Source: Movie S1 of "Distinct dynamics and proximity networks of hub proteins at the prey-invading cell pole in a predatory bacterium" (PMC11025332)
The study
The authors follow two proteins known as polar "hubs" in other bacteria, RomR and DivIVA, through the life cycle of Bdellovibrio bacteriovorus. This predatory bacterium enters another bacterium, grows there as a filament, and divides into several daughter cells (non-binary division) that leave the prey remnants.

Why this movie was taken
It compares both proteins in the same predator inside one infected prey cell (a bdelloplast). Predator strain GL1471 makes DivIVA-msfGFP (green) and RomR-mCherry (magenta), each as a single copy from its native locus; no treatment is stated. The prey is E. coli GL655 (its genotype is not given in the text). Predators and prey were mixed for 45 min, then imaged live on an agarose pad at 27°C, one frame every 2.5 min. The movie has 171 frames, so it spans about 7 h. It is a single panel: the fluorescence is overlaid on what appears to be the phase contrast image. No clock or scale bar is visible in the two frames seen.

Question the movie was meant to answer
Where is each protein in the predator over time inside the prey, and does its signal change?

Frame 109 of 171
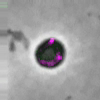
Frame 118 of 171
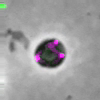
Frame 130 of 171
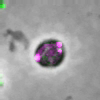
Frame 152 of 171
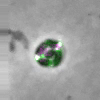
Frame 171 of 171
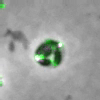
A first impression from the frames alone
RomR clusters form first and DivIVA later gathers on the same sites. Seen: a new RomR cluster appears at about frames 107-112, and three compact clusters exist by frames 117-118 while DivIVA is only a faint haze. The clusters turn paler from about frames 127-137 and are near white with a DivIVA fringe by frames 146-156. Lobes become distinguishable only around frames 132-141, so RomR marks at least one later boundary roughly an hour earlier, at 2.5 min per frame. Known: DivIVA-type scaffolds are usually thought to arrive early at poles or septa and recruit other proteins. Inference: during non-binary division RomR, or something upstream of it, may mark future poles before DivIVA. Weak points: DivIVA below detection could already be there, and saturated overlap plus the phase halo makes white hard to interpret.

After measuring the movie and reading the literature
RomR marks division sites before DivIVA arrives
Inside its prey, the growing predator in this movie gathers the protein RomR at new sites about 40 to 65 minutes before the protein DivIVA collects at the same places, an order the source paper itself reports and plots for 20 infected prey cells.

Missing tests first: no one has shown here where DivIVA goes without RomR, no fluorophore swap was done, and the movie gives only a denoised 8-bit overlay. The order below is seen; its cause is not tested.

Late in growth the coiled Bdellovibrio filament in this single infected prey cell gains two new RomR clusters besides the inherited one. At the right-hand new cluster, the only site clear of the phase rim, RomR contrast passes every threshold tried at frame 108. Green passes the lower three at frames 125-126 and the strictest at 138. The lag is thus about 42-45 minutes, or 75 at the strictest threshold. A blind peak finder sees three RomR peaks at frame 108 and no DivIVA peak until frame 130. The same green channel shows bright DivIVA in the first 45 frames.

Some measurements weaken the overlay. A control point at the rim brightens in both channels by almost as much as the right cluster's green. Green creeps up early at the old pole and slightly at the right cluster, the left cluster never has a clean zero, and red is clipped. The paper's separate channels of this same cell settle the order: GFP is nearly dark at 332.5 minutes (frame 108), DivIVA is arrowed at the left cluster and old pole at 382.5 (frame 128), and at the right cluster by 397.5 (frame 134). All three of three RomR sites end with DivIVA, and the right site's lag is 50-65 minutes by that marking.

Across cells, the paper's plot has first RomR before first DivIVA in 20 of 20 bdelloplasts. The stronger wording, DivIVA only after all RomR, is visible in 15 of 20, contradicted in 1, and unreadable in 4 because no separate dot shows.

The best reading is two separate placements. RomR localization is unperturbed without DivIVA. DivIVA is scarce for three hours and abundant at four and five, in smaller prey; that scarcity sets the delay is an inference. Since DivIVA marks septa that lack RomR, a general need for RomR is unlikely. ZapA precedes RomR, so the divisome may act upstream, also untested.

The source paper states, shows and plots this finding, so nothing substantial is left as new. Earlier papers that I opened had each protein separately. The first reader's observation and cautious interpretation stand, but as a known central result, with low interest.

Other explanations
1) Detection limit: weaker DivIVA foci present earlier. For: denoised 8-bit display, low total DivIVA, green creep from f108-116 at the old pole and right focus. Against: right focus green is about -4 while RomR is strong, and the GFP panel is nearly dark at 332.5 min. About 10%, for sub-threshold foci. 2) Phase brightening or clipping makes the foci pale. For: R clips and the rim control rises equally in both channels. Against: separate GFP panels show foci at all 3 sites. Contributes to the overlay timing; about 3% as the whole explanation. 3) Fluorophore maturation. For: no swap done. Against: mCherry generally matures more slowly than msfGFP (established knowledge), which works against this order. About 3%. 4) RomR recruits DivIVA generally. For: colocalization follows RomR. Against: DivIVA marks every septum but only some carry RomR, and it marks poles and septa in E. coli. About 5%, untested. 5) The divisome positions both. For: ZapA precedes RomR. Against: only partial colocalization. About 40%, untested.

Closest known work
Nearest: PMC11025332 (opened, the source): same finding, same movie, 20 bdelloplasts and the divIVA deletion. What is left as new: nothing beyond a per-focus lag measured here in one cell and the note that 1 of 20 plotted rows departs from 'after all RomR foci'. PMC6428892 (opened, passages): multiple RomR-mCherry foci by 3 h, 'likely the predatory poles of each of the new progeny'; no DivIVA comparison in the passages read. PMC7186360 (opened, passages): DivIVA-mCherry at poles of attack-phase cells and growing filaments, less clear at 3-4 h; no RomR comparison in the passages read.

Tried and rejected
Magenta-minus-green sums as a RomR clock: green subtracts from magenta once DivIVA returns. The left focus as a timing site before f112: halo lifts both channels. White colour as sole evidence of colocalization: R clips. Overlay green contrast as sole proof of DivIVA arrival: the rim control rises in both channels, so the separate GFP panel is needed. RomR recruiting DivIVA: DivIVA also marks RomR-free septa.

